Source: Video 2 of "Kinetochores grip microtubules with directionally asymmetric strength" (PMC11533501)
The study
The authors assemble single kinetochores in vitro from budding yeast (Saccharomyces cerevisiae) whole-cell lysate on short centromeric DNAs tethered sparsely to a passivated coverslip by biotin-avidin. They wash away the lysate, add microtubules, and study how the kinetochores attach to them. There are no living cells in the field.

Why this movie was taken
It is part of the basic description of the microtubule capture assay. Microtubules were incubated with the kinetochores for 15 min and unbound ones washed out before imaging. This example is a kinetochore bound to the side of a microtubule; a companion movie shows one bound to a tip. Cyan: Ndc80-GFP, an outer, microtubule-binding kinetochore protein. Magenta: taxol-stabilized, Alexa647-labeled microtubule. Cyan over magenta looks white. Single panel, TIRF microscopy, which lights only a thin layer next to the coverslip. One frame every 500 ms, 196 frames (about 98 s if every frame is included). No applied flow is mentioned. No clock or scale bar is visible in the frames supplied.

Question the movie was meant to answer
How, if at all, does the microtubule move over time relative to the Ndc80-GFP spot and the coverslip?

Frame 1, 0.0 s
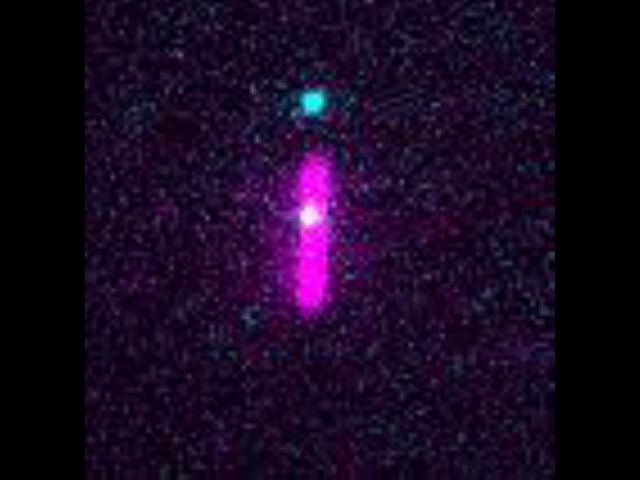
A single yeast kinetochore, built from lysate proteins on a short centromeric DNA anchored to the coverslip, is holding a microtubule by its side. In budding yeast, the centromeric nucleosome and inner kinetochore proteins recruit the outer Ndc80 complex, which binds the microtubule lattice. In cells, kinetochores usually first catch the side of a microtubule through Ndc80; the Dam1 complex gathers at the microtubule tip and strengthens the hold when the kinetochore later converts to it (PMC9344824). Here the Ndc80-GFP spot overlaps the filament about two-fifths of the way from one end, well inside both tips, so the attachment is lateral. It survived the washout of unbound filaments.

A second Ndc80-GFP spot lies beyond the nearer end, roughly in line with the filament but separated from it. It is probably another assembled kinetochore with no microtubule, and can serve as a fixed reference on the surface.

Taxol suppresses growth and shortening, so any movement should reflect the attachment and thermal motion. A rigid bond would hold the filament still; a flexible tether would let it pivot about the spot; a weak, rapidly rebinding contact would let it slide lengthwise. The filament's fairly straight, evenly lit outline suggests it lies close to the coverslip, but one frame cannot separate these possibilities, nor exclude a non-specific contact elsewhere.

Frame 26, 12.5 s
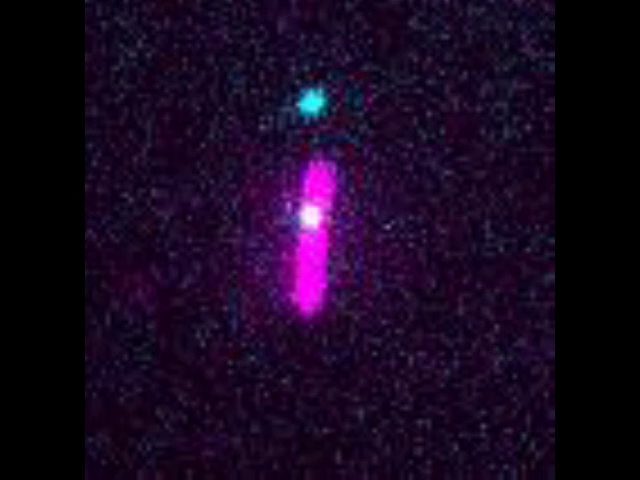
The kinetochore keeps its lateral hold, but the microtubule behaves as if something else also restrains it. Apart from a brief wobble near 7.5 s, the filament changes its orientation by no more than a degree or two for the first 8-10 s. By 12.5 s it has tilted about 3°, with the short arm swung to one side and the far end of the long arm shifted slightly to the other. Both Ndc80-GFP spots stay in place, so stage drift does not explain the tilt.

The arms move oppositely, but the point that stays stillest is not at the kinetochore. It lies within the long arm, about a third of the filament's length from the Ndc80-GFP spot. If the kinetochore were the only hold, the lattice there should move least. A second, unlabelled contact between the long arm and the coverslip is therefore the likelier pivot, with thermal forces probably driving the small rocking and the kinetochore's tether giving slightly.

Sustained sliding is not evident: the spot still sits about two-fifths of the way along, and the tips shift lengthwise by little more than their blurred edges allow me to judge. A rigid grip at the kinetochore is not excluded.

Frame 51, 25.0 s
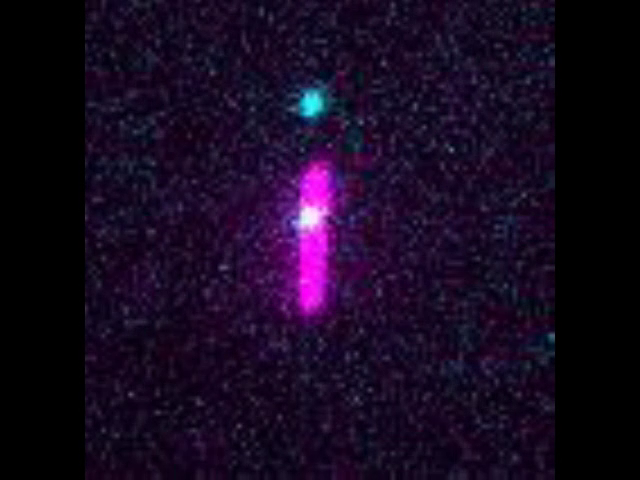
The kinetochore holds the same stretch of microtubule, and the filament has drifted partway back toward its earlier orientation rather than swinging further. It keeps its tilt until about 18 s, then eases by about two degrees by 25.0 s, while both Ndc80-GFP spots stay put. That favours small, undirected thermal rocking over a steady turn.

The rocking is still centred within the long arm rather than at the kinetochore: the short arm moves most, and the stretch about a third of the filament's length away from the Ndc80-GFP spot hardly moves. A second, unlabelled contact with the coverslip explains this better than a stiff tether at the kinetochore, which would leave the kinetochore as the centre. What limits the filament now probably says little about the kinetochore's own flexibility.

The lattice is not visibly sliding past the kinetochore: the bound spot remains about two-fifths of the way along, and neither tip makes sustained lengthwise progress. With a second contact probably helping to hold the filament, this is not yet a test of how well Ndc80 resists slipping.

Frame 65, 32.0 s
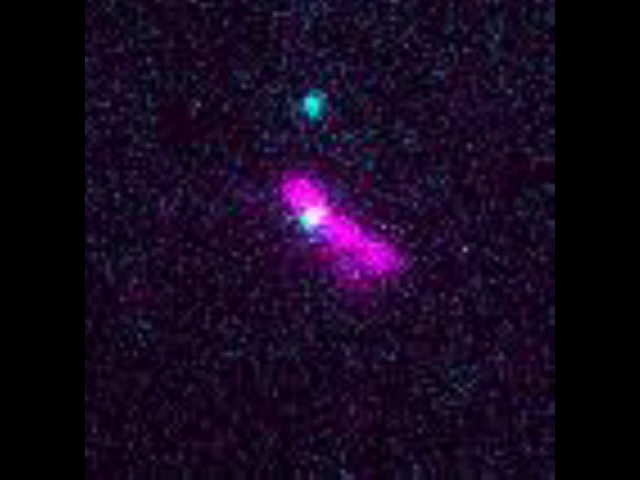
The microtubule now pivots about its kinetochore. It stays almost still through 30.5 s, tilts about 30° within the next half second, fans out at 31.5 s and reaches roughly 50° by 32.0 s, its two arms swinging to opposite sides while both Ndc80-GFP spots stay put. The long arm's blurred, fanned-out end fits rapid movement within an exposure. Thermal forces can probably turn a filament this fast without any motor.

The centre of rotation has also moved. The small rocking before 30.5 s was centred within the long arm; the large swing is centred on the Ndc80-GFP spot. Together with the abrupt onset, this is good evidence that a second, unlabelled contact along the long arm restrained the filament and has just let go. The contact itself is not visible, but a stiff kinetochore tether no longer fits.

The kinetochore remains attached, without clear lengthwise slippage, so it appears to be a strong but flexible hold: Ndc80 probably grips the lattice while the DNA tether or protein linkers permit rotation. Reversals would help distinguish thermal swivelling from residual flow.

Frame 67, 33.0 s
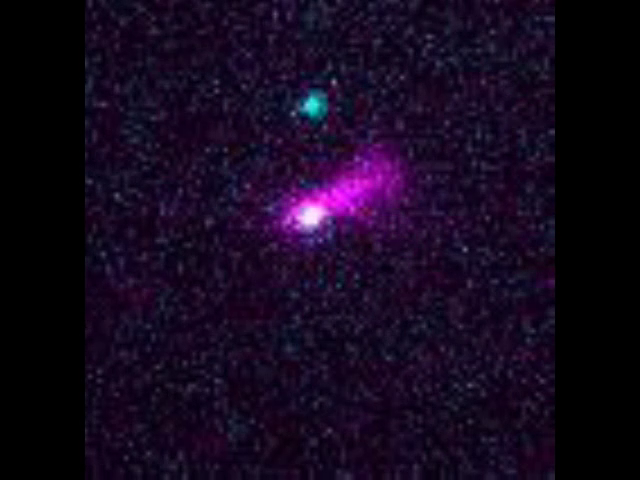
The microtubule keeps swinging on its kinetochore, and the hold survives a large rotation. The filament turns only about 5-10° by 32.5 s, then roughly 60° in the next half second, in the same direction as before. It has now turned about 120° since 30.5 s, while both Ndc80-GFP spots stay put. A joint that turns this far is clearly compliant, probably through the DNA tether or protein linkers; the uneven pace suits thermal rotation. With no reversal yet, residual flow is not excluded.

The long arm dims and spreads toward its tip, probably because it moves during the exposure, lifts out of the thin illuminated layer, or both. That also supports the idea that no second surface contact now restrains it.

The short arm looks shorter and fainter, but the long arm has not lengthened to match, as sliding would require. A small offset between the two imaging channels, which would add to or subtract from each arm as the filament turns, together with blur or tilt, is the likelier cause.

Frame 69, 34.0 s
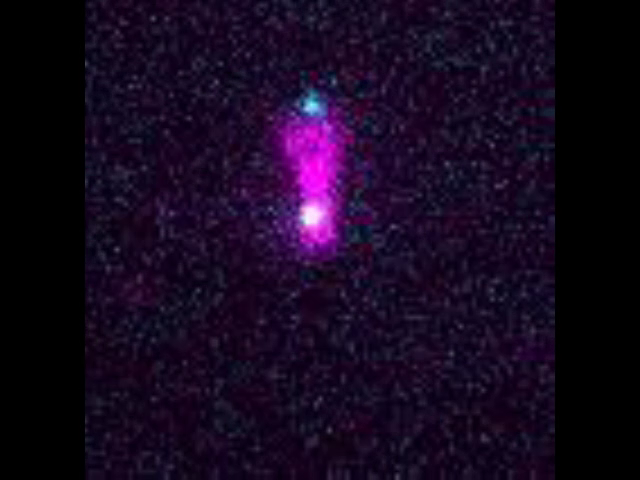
The kinetochore has now let its microtubule turn almost end for end without releasing it. The filament swings about 60° further in the same direction, roughly 180° since 30.5 s, so the long arm now points toward the other, stationary Ndc80-GFP spot. Such freedom probably comes from the DNA tether and its biotin-avidin anchor, or from flexible protein linkers.

The long arm spreads into a fan that narrows toward the kinetochore, most clearly at 33.5 s, which places the pivot there. This fits rapid motion within each exposure, probably thermal; back-and-forth swings are possible, but no reversal is resolved. Residual flow could also turn the long arm downstream, and would then tend to hold it there.

The short arm is clearer again but makes up only about a fifth of the filament, against more than a third when it pointed the other way. A fixed displacement of the filament's image toward the second kinetochore, from imperfect alignment of the two channels, would lengthen the short arm before this half turn and shorten it afterwards, so no slip is needed. The same displacement makes the long arm's tip appear closer to the second kinetochore than it is, and nothing shows capture.

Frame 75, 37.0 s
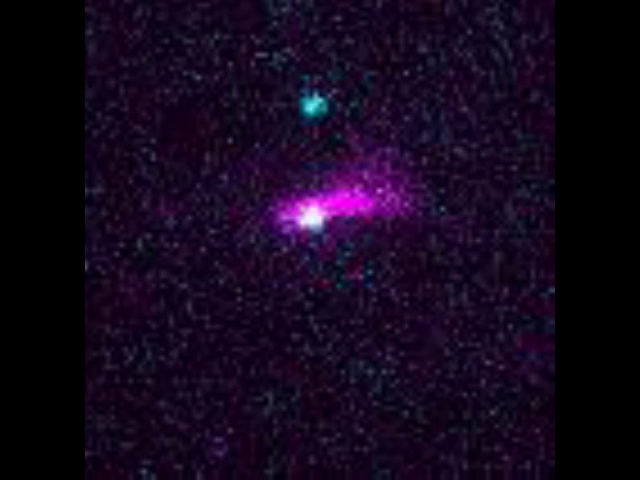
The microtubule now swivels back and forth about its kinetochore, giving the reversals I was waiting for. Its long arm leans one way at 35.0 s, partly returns by 35.5 s, and at 36.0 s makes a two-branched fan, so it occupied orientations roughly 40-50° apart within one exposure. By 36.5 s it leans the other way, then swings about 55° further by 37.0 s. Such irregular reversals fit thermal rotation on a flexible tether and count against steady residual flow.

The bound Ndc80-GFP spot stays at the pivot. In the sharp outline at 34.5 s it appears less than a quarter of the way along, not two-fifths, although the filament's total length has not visibly changed in a way that tilt would explain. This is what a fixed offset between channels predicts once the filament has turned end for end, so it is not evidence of a slip. The proportion is similar at 37.0 s, and no continuing slide is evident.

The second kinetochore did not hold the nearby tip, which swung clear; allowing for the offset, the tip probably did not quite reach it.

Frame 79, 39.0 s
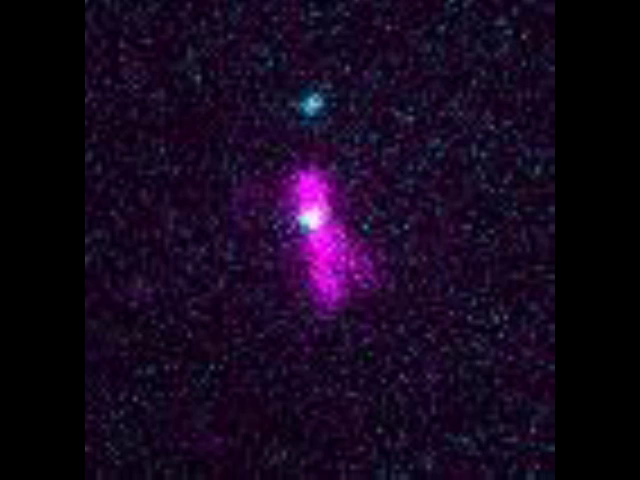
The kinetochore keeps its lateral grip while the microtubule swivels back to near its starting orientation. The long arm swings about 35-45° toward the second kinetochore by 37.5 s, reverses by a similar angle at 38.0 s, then turns through about 90° over the next second, most of it in the last half second. Both Ndc80-GFP spots stay put, and the irregular, reversing motion again fits thermal rotation on a compliant tether. The long arm's side lobe at 39.0 s suggests it occupied more than one angle during the exposure.

The short arm looks longer again, with the kinetochore now nearly two-fifths of the way along. When the filament lies crosswise, the GFP spot sits slightly off its axis, away from the second kinetochore, which shows the channel offset directly: the same offset makes the short arm appear shorter or longer as the filament turns. A fixed grip therefore explains both proportions.

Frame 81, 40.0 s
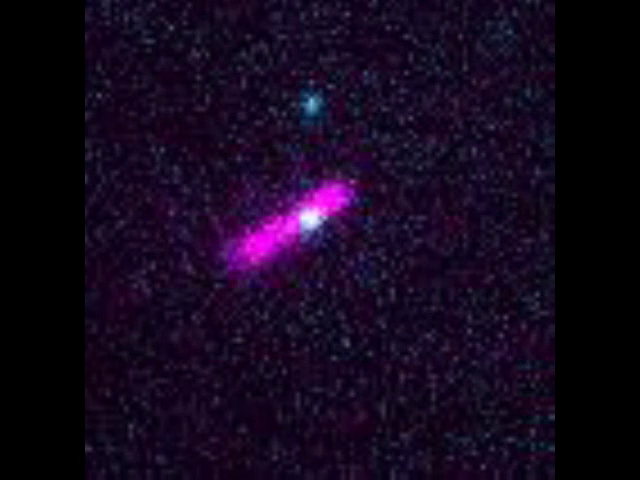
The kinetochore lets the microtubule swing straight past its starting orientation without slowing to a stop there. The long arm turns about 70° in one second, continuing the sense of its last swing, while the short arm moves to the opposite side and both Ndc80-GFP spots stay put. At 39.5 s the long arm forms a two-branched fan about 45° wide that converges on the kinetochore, so it probably dwelt at two angles within that exposure. If a second contact once held the long arm, it did not visibly re-form on this pass.

By 40.0 s the outline is sharp, suggesting a brief lull in thermal rotation with the filament lying close to the coverslip. The kinetochore sits just over a third of the way along, much as at 39.0 s, and again slightly off-axis away from the second kinetochore. This supports a nearly fixed grip with a small channel offset, and weakens the idea of a lasting slip.

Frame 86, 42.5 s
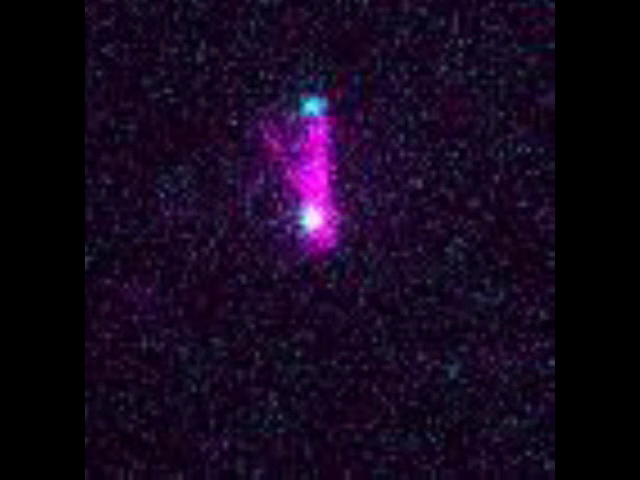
The microtubule keeps swivelling back and forth while the kinetochore holds its side, again as expected for thermal rotation on a compliant tether. The long arm turns about 40-50° toward the second kinetochore by 41.0 s, returns most of the way by 41.5 s, then swings roughly 110° toward it over the next second. The fans at 40.5 and 42.0 s converge on the bound Ndc80-GFP spot, so the filament sampled widely different angles within single exposures without the pivot moving.

At 42.5 s the long arm points straight at the second kinetochore, and its tip appears to meet that spot's edge. The bright line and fainter side branch suggest it spent most of that exposure there. Once the channel offset is allowed for, however, the tip ends about an eighth of the filament's length short of the second Ndc80-GFP spot, so a chance pass is likelier than a capture.

The short arm again looks reduced, to about a quarter of the filament, just after appearing longer crosswise at 41.5 s. Its recurrence with orientation favours the channel offset over sliding along the lattice.

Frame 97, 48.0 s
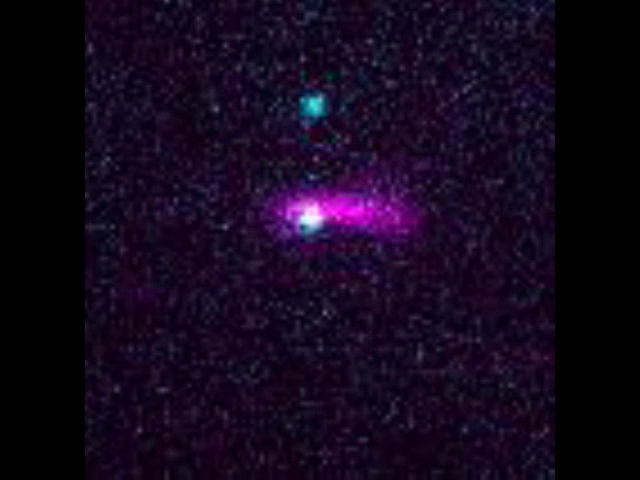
The microtubule keeps swivelling on its kinetochore, and the second kinetochore does not hold the passing tip. From the near approach at 42.5 s, the long arm swings away by about 60-70° by 44.5 s, returns in smaller steps until it points at the second Ndc80-GFP spot again at 46.5 and 47.0 s, then carries on about 90° to the other side by 48.0 s. Allowing for the channel offset, the tip stops about an eighth of a filament length short of that kinetochore each time. In this assay Ndc80 sits only tens of nanometres from its tether point (PMC12833015), so the second kinetochore probably cannot reach the tip, and chance passes explain both approaches. The uneven, reversing pace still fits thermal rotation.

The bound kinetochore stays at the pivot. Its GFP spot lies to the left of the lattice, looking along the long arm, at 43.5 s but to the right at 48.0 s, while keeping a similar offset relative to the coverslip. That strengthens the channel-offset explanation for the varying arm proportions, and no progressive sliding is evident.

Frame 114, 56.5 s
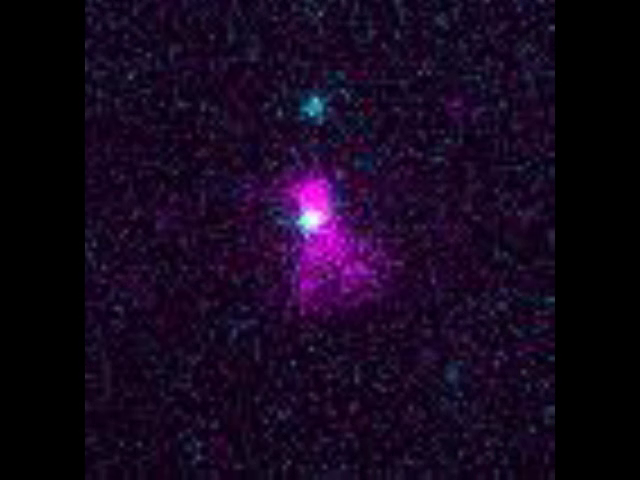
The kinetochore keeps its side-on grip while the microtubule goes on swivelling through several large swings. At 49.0 s the long arm splits into branches about 60° apart. It leans about 30° away from the second kinetochore at 49.5 s, is already leaning toward it at 50.0 s and reaches nearly 50° toward it by 51.5 s. It then swings about 100° away by 52.5 s, and back about 110° between 53.0 and 54.0 s until it points almost at the second kinetochore. From there it turns away in growing steps, about 130° in all by 56.5 s. Turns this large in both directions within a few seconds fit thermal rotation, with no surface contact catching the filament.

At 56.5 s the long arm spreads over roughly 60-75°, with one edge of the fan at its starting orientation. If a surface contact held it for the first 30 s, that contact has not visibly re-formed; it may have been a rare, non-specific adhesion.

The bound Ndc80-GFP spot stays at the pivot. The short arm looks reduced when the long arm leans toward the second kinetochore and recovers to about a third of the filament at 56.5 s, as the channel offset predicts, so lasting slippage remains unsupported.

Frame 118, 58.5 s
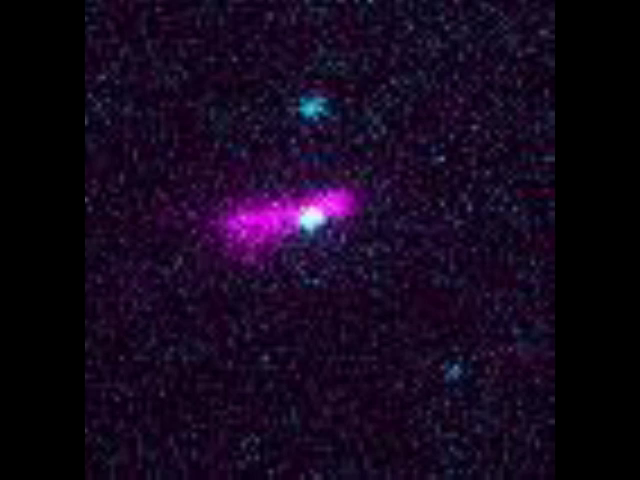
The microtubule swings across its starting orientation again, and the kinetochore keeps its side-on grip throughout. The long arm's average direction turns about 100° in 2 s, all in one sense, until the filament lies nearly crosswise to the line joining the two kinetochores. At 57.0 s it is fairly sharp and close to its starting orientation, yet it moves on within half a second, so this pass gives no sign of a lasting surface contact re-forming there. A one-way run this short is compatible with thermal rotation, given the earlier reversals.

At 58.0 s the long arm splits into two branches about 30-40° apart, while the short arm stays compact between their directions. Microtubules are very stiff over this length, so a rigid filament rocking about the kinetochore during the exposure explains this, and the slight apparent bend at 58.5 s, better than real bending.

The bound Ndc80-GFP spot stays put, about a third of the way along at both 57.0 and 58.5 s, so the grip shows no clear sliding.

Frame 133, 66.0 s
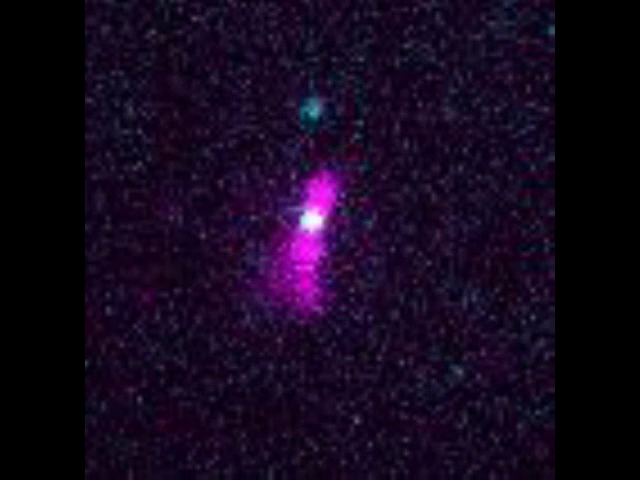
The kinetochore keeps its side-on grip while the microtubule first rocks back and forth, then pauses, then swings back close to its starting orientation. From 58.5 to 63.5 s the long arm ranges over about 65° on either side of a roughly crosswise position, with jumps of about 40° within half a second near 59.0 and 61.5 s and calmer moments between 60.0 and 61.0 s. After a further 35° step it stays within about 8° from 64.0 to 65.5 s, then turns about 35° by 66.0 s, with its long arm again pointing away from the second kinetochore. Thermal rotation on a compliant tether can produce such pauses by chance; a weak passing contact with the coverslip near 64-65.5 s is possible, but nothing shows it directly. The fan at 66.0 s gives no sign of the filament being caught.

The bound Ndc80-GFP spot remains at the pivot, just over a third of the way along throughout. It lies off-axis when the filament is crosswise but on the lattice at 65.0 and 66.0 s, as a fixed channel offset predicts. The outer kinetochore, probably through Ndc80, therefore still resists lengthwise slipping.

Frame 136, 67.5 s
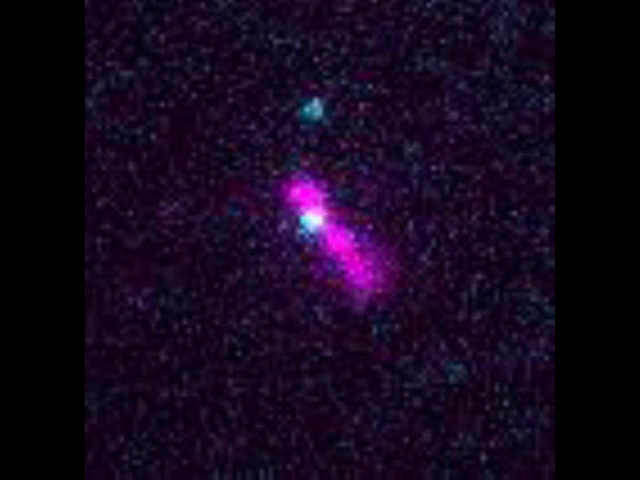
The kinetochore keeps its side-on hold while the microtubule makes one fast swing and then slows. The long arm turns about 40° between 66.0 and 66.5 s, passing the direction that points straight away from the second kinetochore, then only several degrees more by 67.5 s. Its blur narrows over the same second, from a fan roughly 45° wide at 66.5 s to a fairly sharp rod, so the filament explored a smaller range of angles in each exposure. Thermal rotation probably accounts for both phases. A passing contact with the coverslip could also quiet the long arm, but one second of calm is too short to suggest a new restraint.

The bound Ndc80-GFP spot stays put at about a third of the filament's length, with no clear sliding. It again lies off the lattice as the filament tilts, but on the same side relative to the coverslip as before, as a fixed channel offset predicts.

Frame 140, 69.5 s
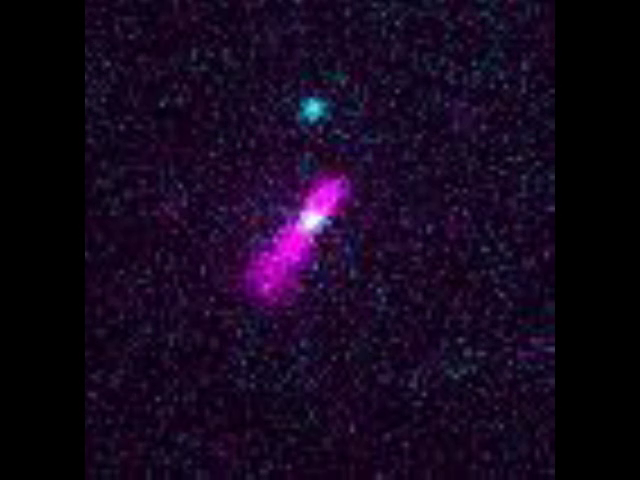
The microtubule breaks out of its brief calm and swings widely, while the kinetochore keeps its side-on grip. The long arm first turns about 25° toward the second kinetochore by 68.0 s. By 68.5 s it has swung back through about 80°, past its starting orientation. It then returns by 15-20° at 69.0 s and turns out again by 35-40° at 69.5 s. At 68.5 s a faint fan trails behind a brighter branch, as expected if the filament swept quickly across and spent more of the exposure on the far side. The irregular reversals fit thermal rotation on a compliant tether, and any contact behind the earlier quiet spell was short-lived.

The bound Ndc80-GFP spot stays at the pivot, a little over a third of the way along at 69.5 s, so there is no clear sliding. It has switched sides of the lattice since 68.0 s but is displaced the same way relative to the coverslip, again supporting a channel offset.

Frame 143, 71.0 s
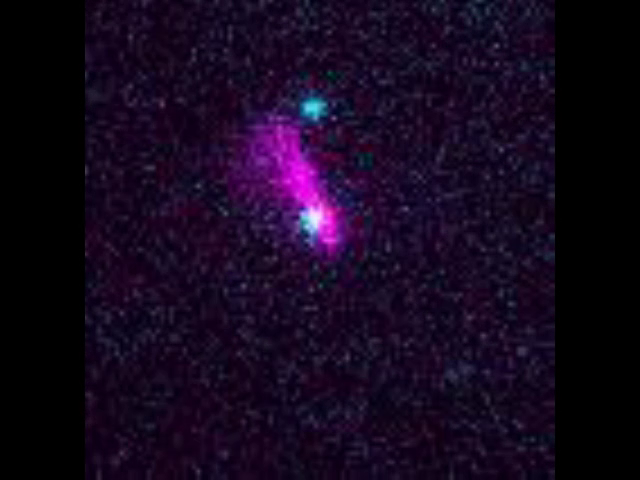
The microtubule makes another large swing toward the second kinetochore, while its own kinetochore keeps its side-on grip. The long arm turns only about 10-15° by 70.0 s, when its sharper outline marks a brief lull, then about 110° in the same sense over the next second. At 70.5 s it dims into a broad fan with two denser lobes roughly 60° apart, so the filament probably lingered at two angles within that exposure; some tilt out of the illuminated layer could add to the dimming. The faint haze trailing behind the arm at 71.0 s fits continued sweeping. Thermal rotation on a compliant tether still explains this start-and-stop pace.

By 71.0 s the tip lies close beside the second Ndc80-GFP spot without clearly overlapping it, so there is no sign of capture. The bound spot stays at the pivot, and the short arm again looks reduced to about a quarter in this orientation, as the channel offset predicts, rather than showing a new slip.

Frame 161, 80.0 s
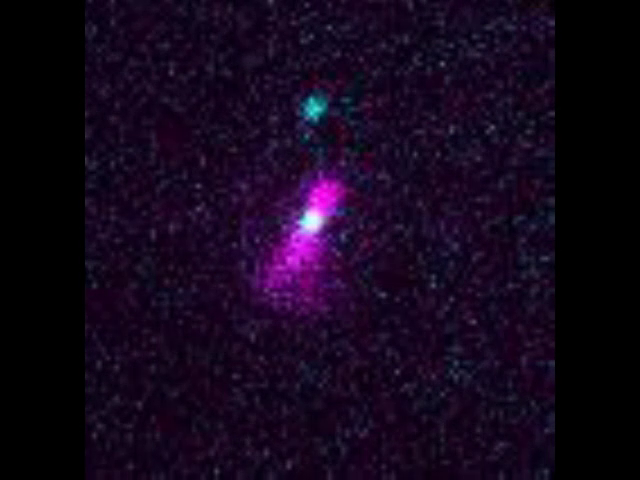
The microtubule explores nearly every in-plane direction while its kinetochore keeps the side-on grip. The long arm points at the second kinetochore at 72.0 s and falls back about 75° in uneven steps by 74.0 s; allowing for the channel offset its tip stops short of that kinetochore, and it is not held. From 75.0 s it turns the other way, passes the second kinetochore at 76.0 s with a step of about 60° and reaches the opposite side by 77.5 s. After a small setback at 78.0 s it jumps about 70° by 78.5 s and continues to 80.0 s.

The filament has thus turned about 240° in one overall sense in 5 s, passing the second kinetochore on the way. Adding up every half-second step since it came free, it has gained about two net turns in that sense without visible recoil. That suggests little torsional resistance, perhaps because the DNA or its biotin-avidin anchor swivels. The broad fans at 78.5 and 80.0 s still fit thermal motion.

The bound Ndc80-GFP spot stays at the pivot. The short arm looks about a fifth to a quarter of the filament near 72 s and a third at 80.0 s, repeating the orientation-dependent offset without progressive sliding.

